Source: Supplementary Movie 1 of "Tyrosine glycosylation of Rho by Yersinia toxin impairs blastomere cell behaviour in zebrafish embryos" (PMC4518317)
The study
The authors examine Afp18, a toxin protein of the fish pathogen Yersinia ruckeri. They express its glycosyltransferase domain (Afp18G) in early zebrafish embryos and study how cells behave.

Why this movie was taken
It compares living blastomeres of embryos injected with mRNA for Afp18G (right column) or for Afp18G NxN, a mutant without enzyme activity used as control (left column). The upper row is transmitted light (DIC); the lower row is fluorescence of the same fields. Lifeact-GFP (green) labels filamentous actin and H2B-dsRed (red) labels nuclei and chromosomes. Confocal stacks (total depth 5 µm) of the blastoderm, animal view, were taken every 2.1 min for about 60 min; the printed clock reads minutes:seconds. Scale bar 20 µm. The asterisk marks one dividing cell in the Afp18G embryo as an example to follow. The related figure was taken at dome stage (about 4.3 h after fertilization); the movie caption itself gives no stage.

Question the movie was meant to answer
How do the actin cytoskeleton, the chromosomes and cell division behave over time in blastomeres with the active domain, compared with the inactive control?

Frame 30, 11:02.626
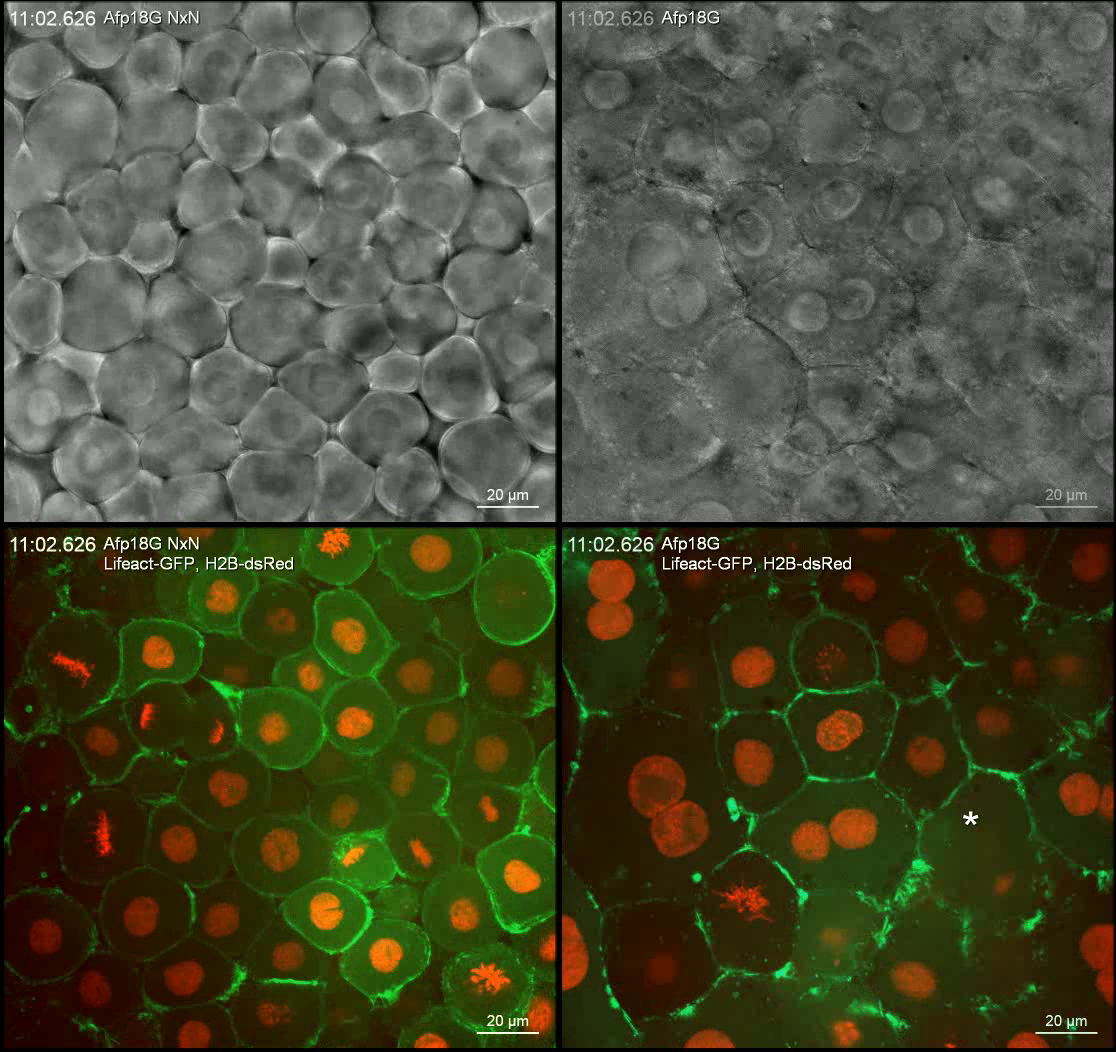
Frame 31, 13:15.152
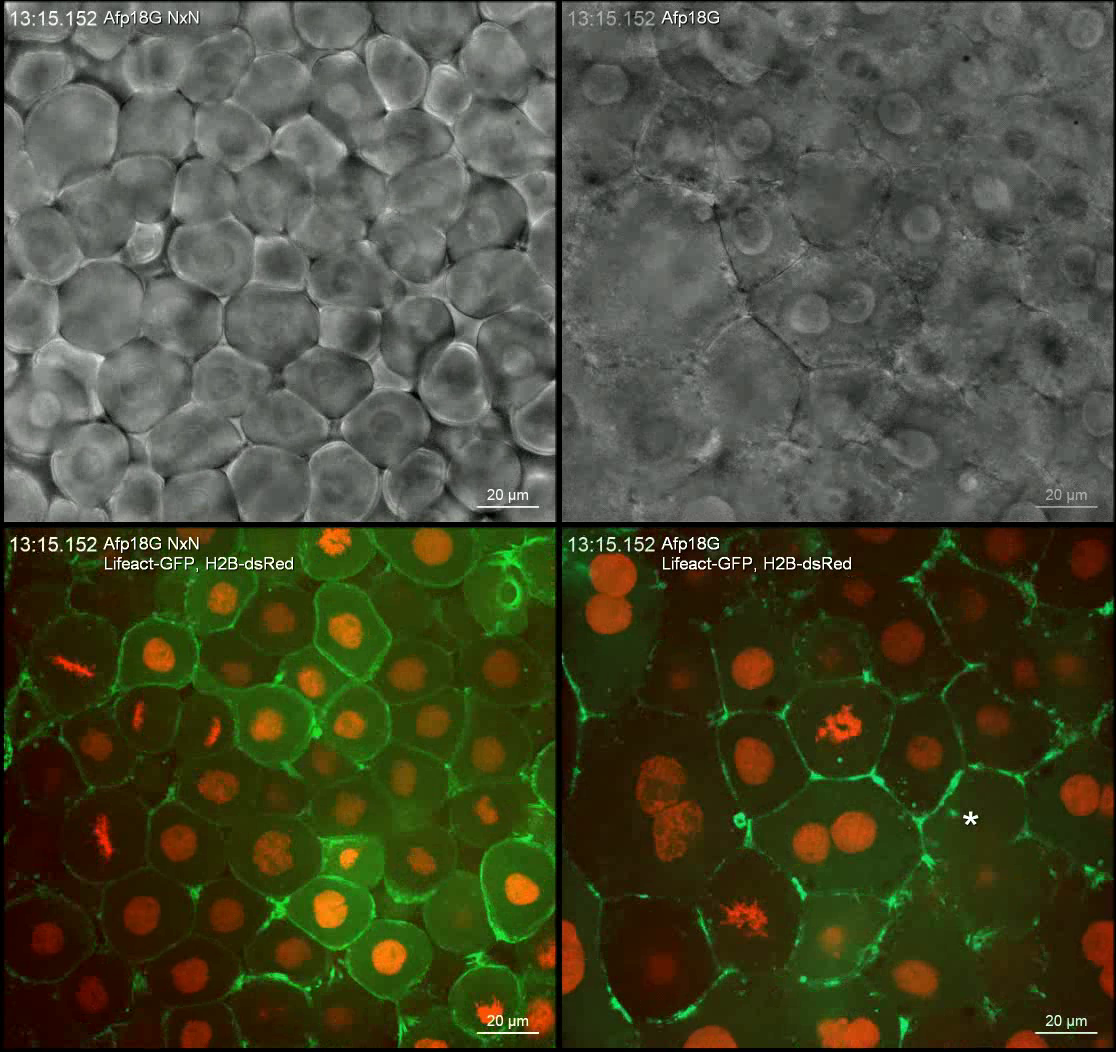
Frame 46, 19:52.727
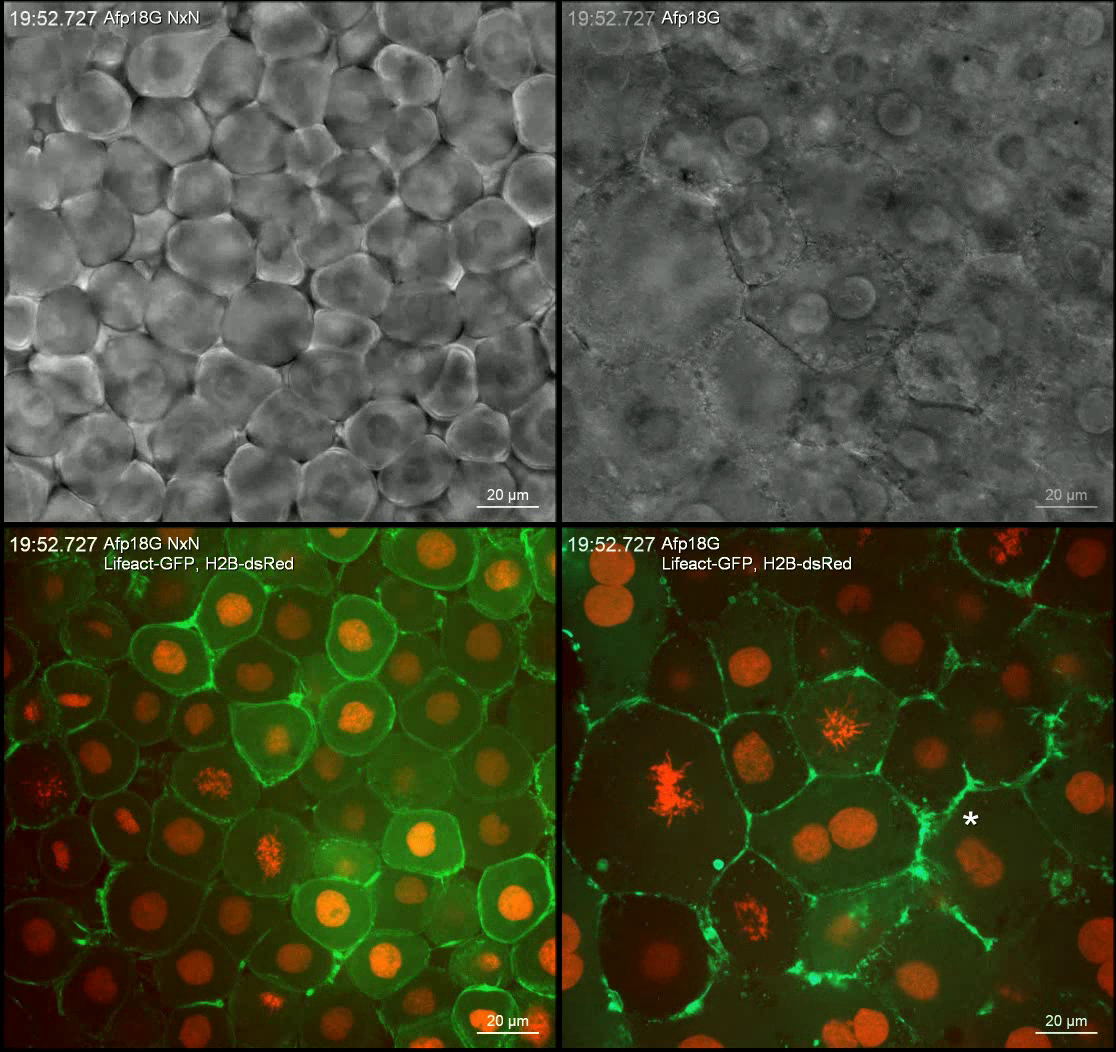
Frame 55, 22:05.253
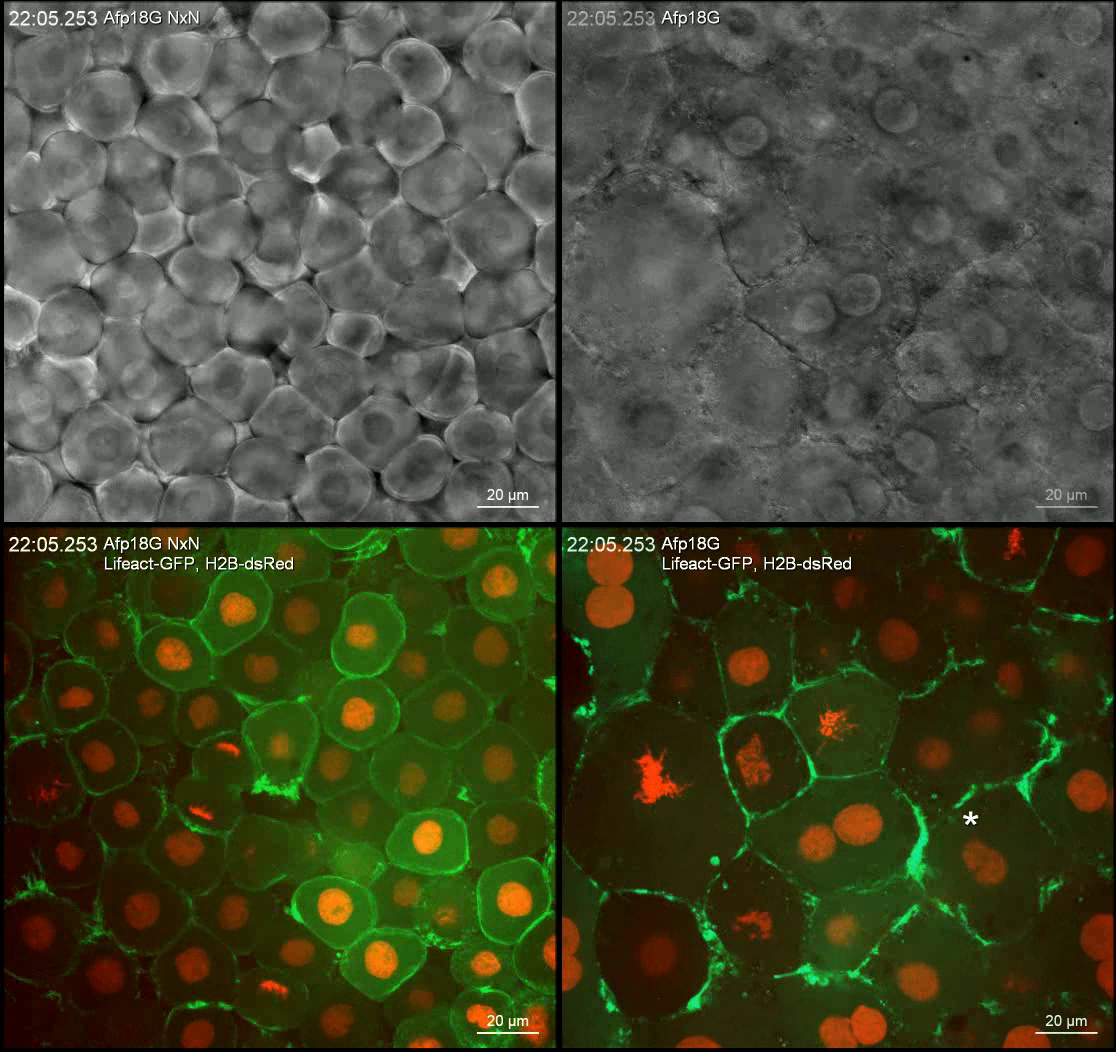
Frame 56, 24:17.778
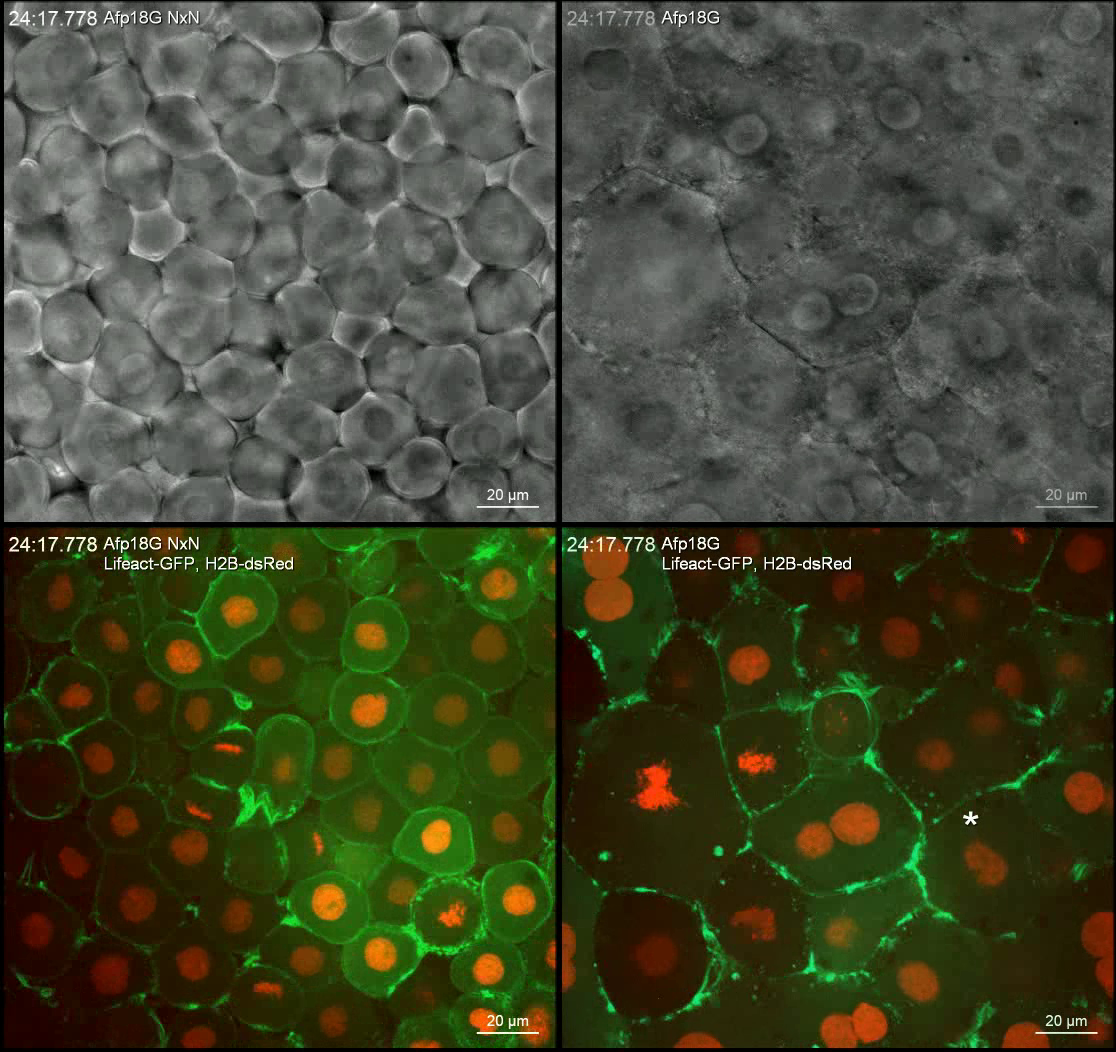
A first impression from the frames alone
Two nuclei in one cytoplasm enter mitosis together, pool their chromosomes, and come back as a single oversized nucleus with no visible anaphase. Seen: the two nuclei coarsen at 11:02 and lose their outlines together at 13:15. Separate chromosome clusters at 15:27 merge into one figure with protruding arms by 17:40-19:52. That figure compacts, then smooths without separated sets by 37:32-39:45 into one angular nucleus, which rounds and swells to about 20 µm by 48:35. This is a complete binucleate-to-mononucleate cycle. Known: cells that fail cytokinesis can combine their genomes in the next mitosis, and cells can slip out of a prolonged mitosis. Inference: both genomes now share one envelope, giving a polyploid nucleus through cleavage failure followed by slippage.

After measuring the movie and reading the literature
Two nuclei become one without visible chromosome separation
In one toxin-expressing fish embryo, one giant cell with two nuclei pooled both sets of chromosomes in a long mitosis and rebuilt one large nucleus without visibly separating them; a second two-nucleus cell did not end this way, and some control cells also left mitosis unseparated, so the toxin cannot be named as the cause.

The sequence is real, but seen in one cell. In the Afp18G embryo a giant blastomere starts with two touching nuclei, 18.5 and 17.9 µm wide. Both coarsen at 11:02, lose their outlines at 13:15, form two chromosome tangles at 15:27 and one figure from 17:40. It compacts, smooths at 37-40 min and swells into one nucleus, 21.5-22.6 µm at the end. Of two binucleate cells that entered mitosis, both pooled their chromosomes but only this one ended with one nucleus; the other furrowed and ended with two masses.

The decisive tests, a full-depth stack and DNA content, cannot be run. In their place I followed H2B signal through exit. The target stays one object, dips to 177 from 199-271 and recovers, whereas a control set at anaphase falls from 54 to 18-30. This test is noisy: one slipping control cell dipped 45% and recovered. Transmitted light shows one nuclear outline afterwards. Against complete pooling, section signal in the final nucleus is only about 0.7 of the two parents together. A thin slab undersamples a larger nucleus, and spherical volume gives 0.96, but that is an assumption, and other nuclei in the embryo also grow to 18.7-20.9 µm. A cleft at 31-35 min leaves room for a brief failed anaphase.

'Cleavage failure followed by slippage' is partly supported. The earlier cleavage failure was not filmed. Slippage does not need two nuclei: of five Afp18G mitoses with a visible outcome, three ended as one nucleus without visible anaphase, two of them from mononucleate cells. The authors' asterisk cell separated its chromosomes, and the sets then came together in one lobed profile.

The control limits the claim most. About nine of twelve scored control mitoses separated within about 9 min, but three bright cells did not. They carry about twice the H2B brightness of dividing controls, so label load or light stress may contribute. The target is not bright, which leaves cell size, ploidy, extra centrosomes or the toxin. None was tested, and there is one embryo per condition.

The paper reports large, multinucleate cells and calls nuclear division normal. Figure 3a appears to show this very cell near 24:17, labelled only as abnormally large. Mononucleate outcomes after cytokinesis failure are known in human cells, and re-entry of binucleate zebrafish cells in rab25 mutants. What remains is one clear, undescribed live example in zebrafish, not a shown toxin effect.

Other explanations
1. Anaphase along the viewing axis, second set outside the slab. For: thin slab; section H2B 0.7 of summed parents; other cells leave focus. Against: no lasting halving, continuous figure, one DIC outline. About 15%.
2. Failed or reversed anaphase, sets recombining. For: cleft at 31-35 min; the asterisk cell's sets come together in one lobed profile. Against: two sets never seen in the target at 2.2-min sampling. About 25%.
3. Label or light stress drives the slippage. For: 3 of about 12 control mitoses slip, all bright (net H2B 141-180, Lifeact background 84-107, versus 58-75 and 16-61 in dividing controls at prophase). Against: the target is only 74-87 and A4 and A7 74-91, where control cells divide; display scaling may differ between panels. About 35% as main contributor.
4. Extra centrosomes or multipolar spindle. For: two nuclei should bring four poles. Against: mononucleate A4 and A7 also slip. No tubulin label; untested.
5. Fusion of interphase nuclei. Excluded in the target: condensed chromosomes and DIC outline loss come between.
Rivals 3 and 4 concern cause and can hold together with 1 or 2.

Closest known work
NEAREST OPENED: PMC13672370 (passages), human cells: slippage gives one polyploid nucleus; cytokinesis failure gives binucleate cells and a small percentage of mononucleate ones. Left as new: the two-to-one sequence followed live in one zebrafish blastomere.
PMC8034978 (opened, passages): zebrafish rab25 mutants; binucleate EVL cells stay mitotically active, with multipolar cytokinesis, and become more multinucleate. Same tissue stage and re-entry; opposite outcome.
PMC7618924 (opened, passages): slippage in 2 of 223 human and 3 of 255 mouse trophectoderm divisions with labelled nuclei; starts from mononucleate cells.
PMC13047055 (abstract only): daughter-cell re-coalescence and polyploidy from overlong chromosomes.
PMC2686166 (abstract only): zebrafish Aurora B mutant, failed furrows.
PMC6811537 (abstract only): tetraploid mouse blastomeres mis-segregate.
PMC5438690 (opened, no passage matched).

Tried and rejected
- Fixed-threshold H2B: missed dim interphase chromatin; replaced by adaptive thresholds. Its 41 -> 28 fall is reported as evidence against.
- A check value for the final nucleus (203): crop too small; not used, but reported.
- DNA content from section intensity: not possible with a 5 µm slab and unknown display scaling.
- Large final size as proof of pooling: rejected, other nuclei reach 18.7-20.9 µm.
- Toxin-specific slippage: not accepted, 3 of about 12 control mitoses slip.
- H2B overload as the whole cause: not accepted, the target is not bright per unit area.
- 'Extra nuclei cause the slippage': not accepted, A4 and A7 have one nucleus.
- Ten literature searches found no report of this exact sequence in zebrafish; they cover only titles and abstracts of open papers.

